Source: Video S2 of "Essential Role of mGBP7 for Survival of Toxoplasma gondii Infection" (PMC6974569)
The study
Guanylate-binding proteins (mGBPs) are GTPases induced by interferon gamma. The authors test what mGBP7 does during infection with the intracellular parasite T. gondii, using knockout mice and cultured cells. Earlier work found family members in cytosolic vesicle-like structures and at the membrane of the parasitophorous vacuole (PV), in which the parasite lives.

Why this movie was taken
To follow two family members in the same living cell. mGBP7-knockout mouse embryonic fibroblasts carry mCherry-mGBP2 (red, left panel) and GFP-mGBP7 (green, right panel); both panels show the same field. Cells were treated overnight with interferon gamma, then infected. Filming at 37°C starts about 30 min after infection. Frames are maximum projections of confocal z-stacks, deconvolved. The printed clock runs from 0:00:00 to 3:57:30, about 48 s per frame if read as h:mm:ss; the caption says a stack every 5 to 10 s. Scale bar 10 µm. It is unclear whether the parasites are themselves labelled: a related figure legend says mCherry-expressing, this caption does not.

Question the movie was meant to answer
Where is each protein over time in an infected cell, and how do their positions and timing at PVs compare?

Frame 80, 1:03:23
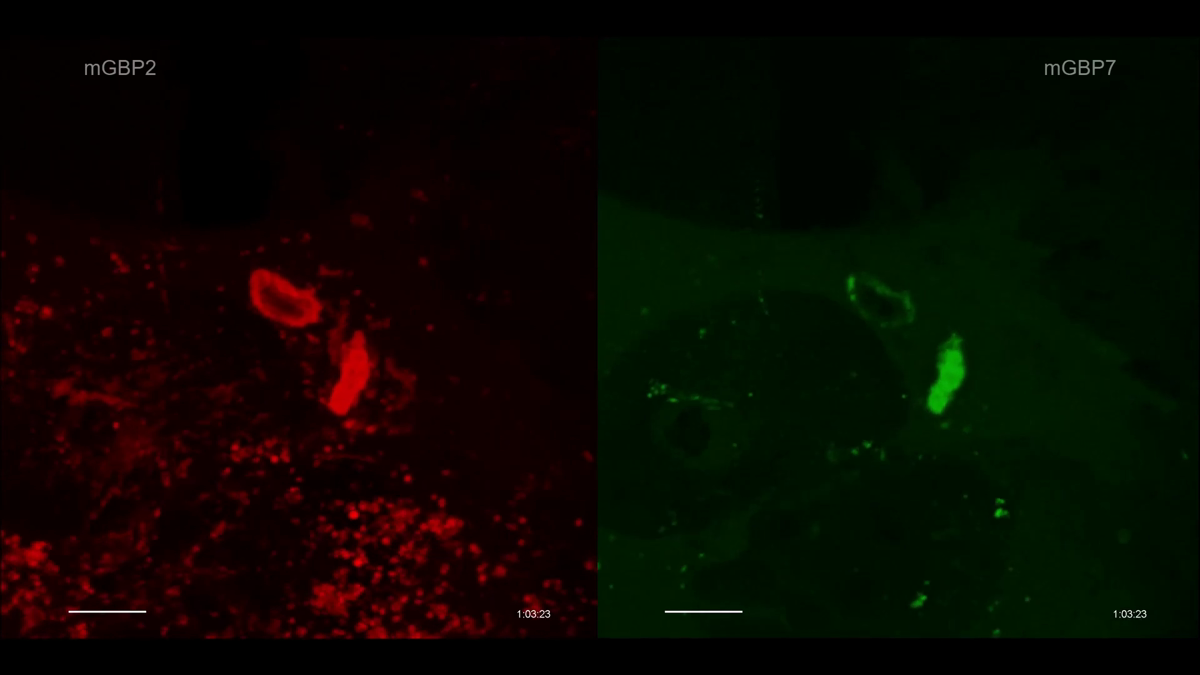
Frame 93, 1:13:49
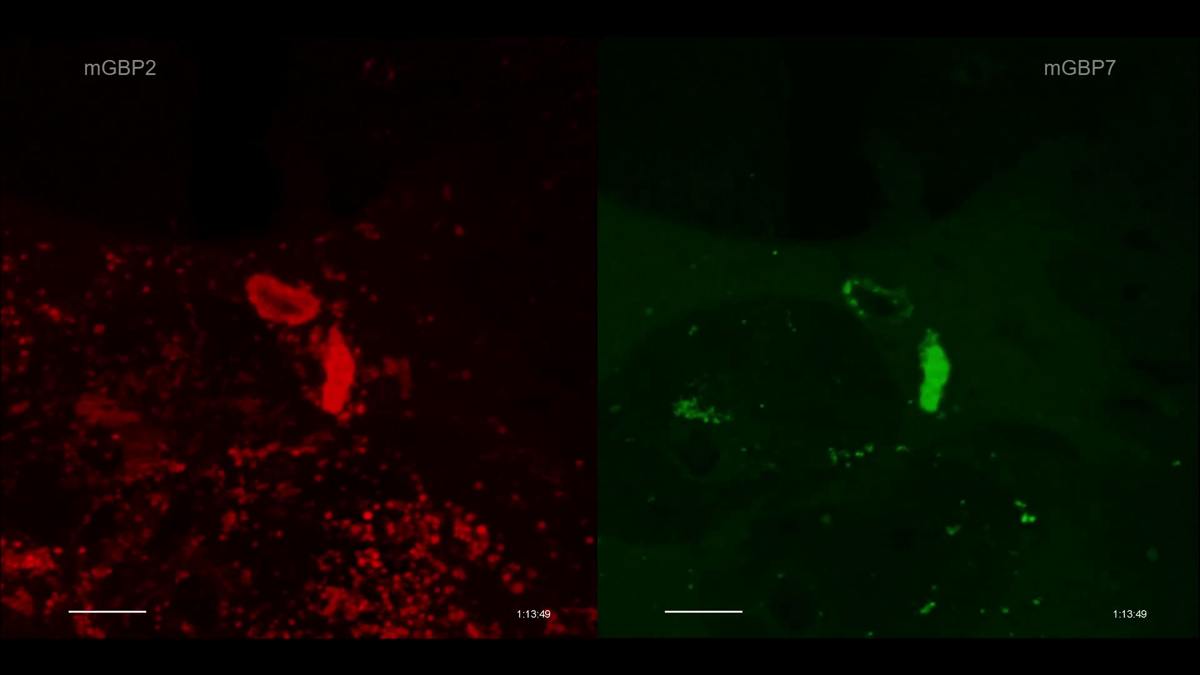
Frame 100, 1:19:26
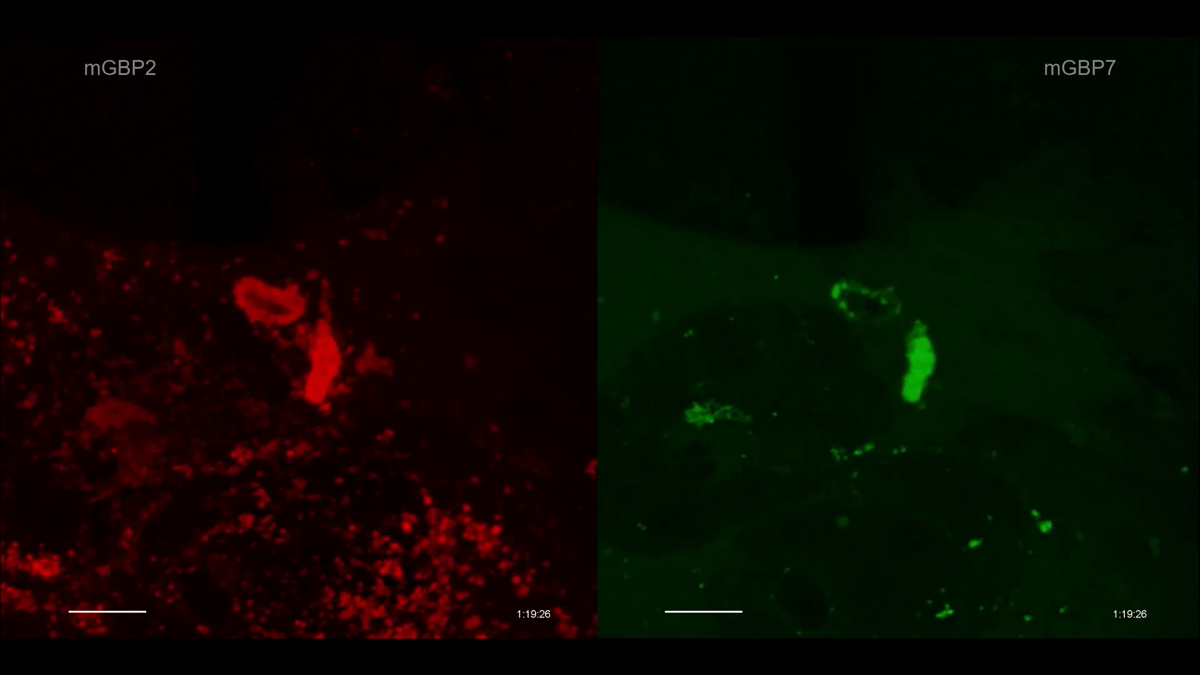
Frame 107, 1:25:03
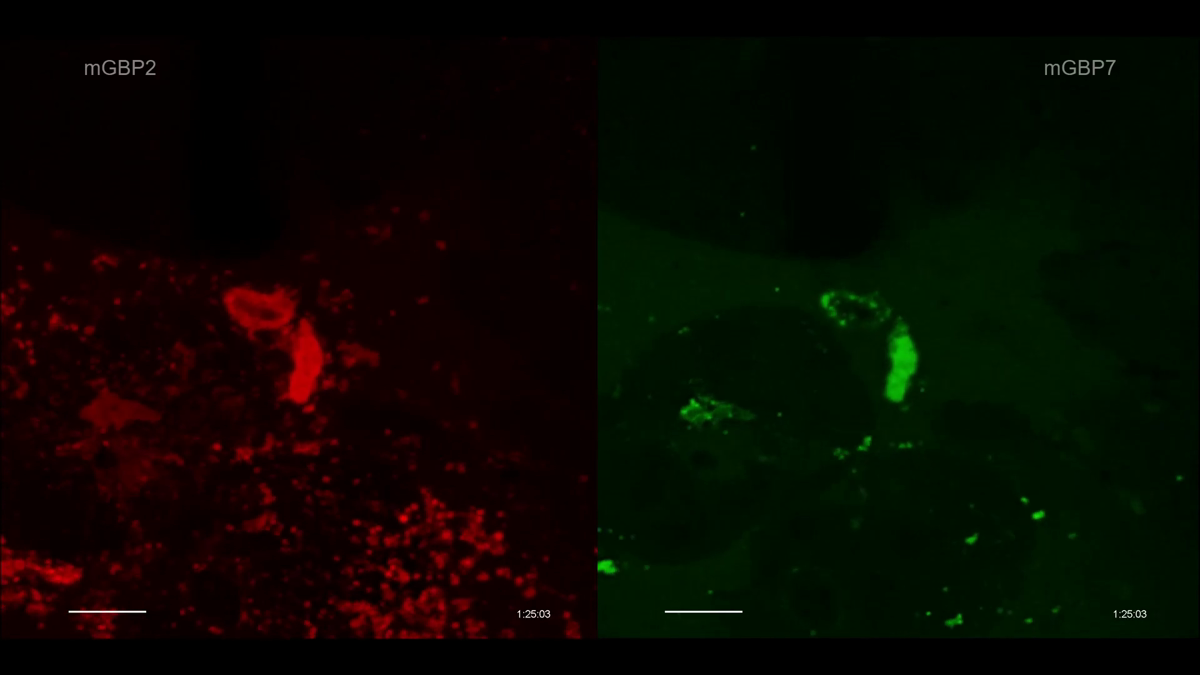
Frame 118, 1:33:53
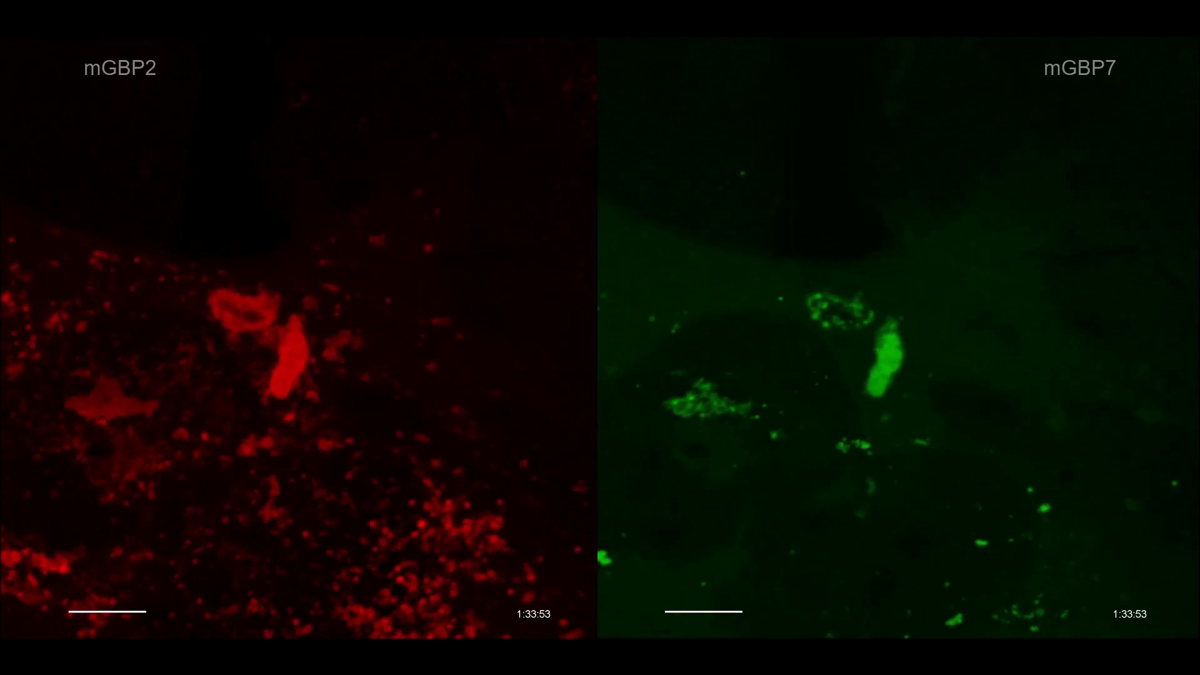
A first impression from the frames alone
MGBP2 fills the vacuole in minutes, mGBP7 follows over about an hour. Frames: by the notes' measurements, mGBP2 goes from rim to filled lumen in about two minutes (printed clock 0:55 to 0:57). mGBP7 stays a beaded rim around a centre darker than cytosol. It rises strongly only after about 1:14 and covers the interior by about 2:10. One opening that admits all soluble protein should let diffuse mGBP7 in at once, so a hole alone does not explain the lag. Inference: mGBP2 may enter or bind first and create sites for slow mGBP7 assembly, or mGBP7 may need a later signal such as exposed parasite membrane. The alternative is coat over the top and bottom of the vacuole seen in projection. If the caption's 5 to 10 s interval is right, both intervals shrink, but the order stays.

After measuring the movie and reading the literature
Vacuole fills with mGBP2, then mGBP7 clusters
In one filmed parasite vacuole the defence protein mGBP2 fills the inside within minutes and mGBP7 clusters there over the next hour, as the authors already showed; a faint early rise of mGBP7 in that one vacuole suggests, without proving it, that mGBP7 is slow to assemble rather than shut out.

What cannot be tested comes first. There is one filling event, in a projected, deconvolved and compressed video, with no free fluorophore, membrane marker, mid-plane or mGBP2-deficient control. No other movie opened carries mGBP2. Cause is therefore inference.

The vacuole begins as a hollow mGBP2 ring. Its interior brightens about fourfold in red between frames 68 and 73, mostly over frames 70 to 72, about 1.6 min by the printed clock. mGBP7 is then a beaded rim. Concentrated mGBP7 starts to rise inside at frame 94, is half-way at frame 135 and plateaus near frame 180 or later, as puncta that spread inward. The order the first reader saw is real in this vacuole.

It is also published. Figure 4B shows this vacuole at 54, 57, 86 and 120 min, and the text says mGBP7 in several cases follows mGBP2 entry into the lumen and proposes a hierarchy. Figure S2 shows a mGBP2 ring without mGBP7.

The added argument was that one opening should admit diffuse mGBP7 at once, and does not. The pixels lean the other way. At frame 69 lumen green steps from 14.1 to 17.8 and stays up; relative to cytosol it goes from 0.50 to about 0.75, while nucleus and cytosol do not step. At that frame green has made about half of its change and red 2%. A modest rise is what a dim soluble pool should give when it fills the space around a parasite that still excludes it; mGBP2 brightens more because it concentrates, most along the inner edge.

Several results weaken this. Red also begins faintly at frame 69 at the lumen edge. The green gain is weak in the right half. Eight of 604 control patches changed as much at that frame, six of them dark, although none as suddenly. A coat cap entering the projection is not excluded. In another patch, perhaps not a vacuole, both proteins appear nearly together. In Movie S1 mGBP7 builds up without abrupt loss of parasite mCherry.

Earlier work fits. Cytosolic mCherry enters after mGBP2-positive vacuoles are disrupted, and mGBP2 then reaches the parasite membrane; with IRG proteins the parasite becomes permeable 20-40 min after rupture, near the 18 min here.

Verdict: the mGBP2 step and later mGBP7 are confirmed and already in the paper. The claim that a hole cannot explain the lag is not supported. What is left is one small early mGBP7 rise in one vacuole, worth checking in single planes with a free fluorophore.

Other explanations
1. Selective entry: mGBP2 is admitted and mGBP7 kept out until a later signal (the first reader's reading). For: concentrated mGBP7 comes much later, and the centre stays darker than cytosol. Against: green reaches half of its change at frame 69 while red is at 2%; its premise treats cytosol-level mGBP7 as absence. About 10%.
2. Coat over the top or bottom of the vacuole brought into projection, or a z shift. For: maximum projection, no z data. Against: nucleus and cytosol do not step; rim red changes little over frames 70-72; the main green and red steps fall on different frames. About 20%.
3. Compression or deconvolution spill makes the green step, with the mGBP2 entry real. For: small step on blocky video; 8 of 604 controls match its size. Against: none is as sudden; it persists over 20 frames and falls within two frames of an independent red event; rim green did not rise at frame 69. About 20%.
4. mGBP2 must build sites for mGBP7 (hierarchy). Compatible with the best explanation and proposed by the paper at the PVM; dependence is untested here. In another patch of the same movie, possibly not a vacuole, both proteins appear within a few frames of each other (frames 72-80), so a long lag is not obligatory.

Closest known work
Nearest: PMC6974569 (source, passages read): same movie, same vacuole, same order. Left as possibly new: only the small early rise of diffuse mGBP7, in one vacuole.
PMC4786432 (opened, passages): mGBP2 crosses the PVM or the PVM disrupts, and mGBP2 accumulates on the parasite membrane; cytosolic mCherry flows into the PV after disruption. Same: mGBP2 entry, soluble influx. Differs: no mGBP7 in the passages read.
PMC2629126 (opened, passages): PVM rupture, then parasite permeable to cytosolic protein 20-40 min later, with IRG proteins and free Cherry. Same: two-step sequence, similar delay. Differs: no GBPs in the passages read; permeability, not assembly.
PMC10973475 (opened, passages): GBP7 found near GBP2-positive vacuoles; no entry order in the passages read.
PMC11761162, PMC9839784, PMC7314798 (abstract openings only): mGBP2 partner and membrane binding; GBP1 then GBP2-4 on bacteria.

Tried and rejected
Movie S1 (GFP-mGBP7, mCherry parasite): I looked for a sudden loss of parasite mCherry as mGBP7 arrives. mGBP7 rises from about frame 410 (clock about 1:28) over some 20 min while parasite mCherry stays level, so no abrupt lysis is seen; this speaks mildly against tying mGBP7 build-up to parasite permeability, and projected green cannot be placed inside or outside that parasite. Movie S3: no filling event and no mGBP2. The bright neighbouring body is already filled in both colours at frame 1. Vacuole shrinkage after frame 71 (about 2,960 to 2,550 px by frame 96) depends on a moving threshold and bleaching and was not pursued. Whole-vacuole red rises a little, then declines, so influx and redistribution could not be separated. Areas after frame 103 are unreliable because the neighbour touches the vacuole. A clean green-before-red order was tested by sub-region and weakened: red begins faintly at frame 69 at the edge.

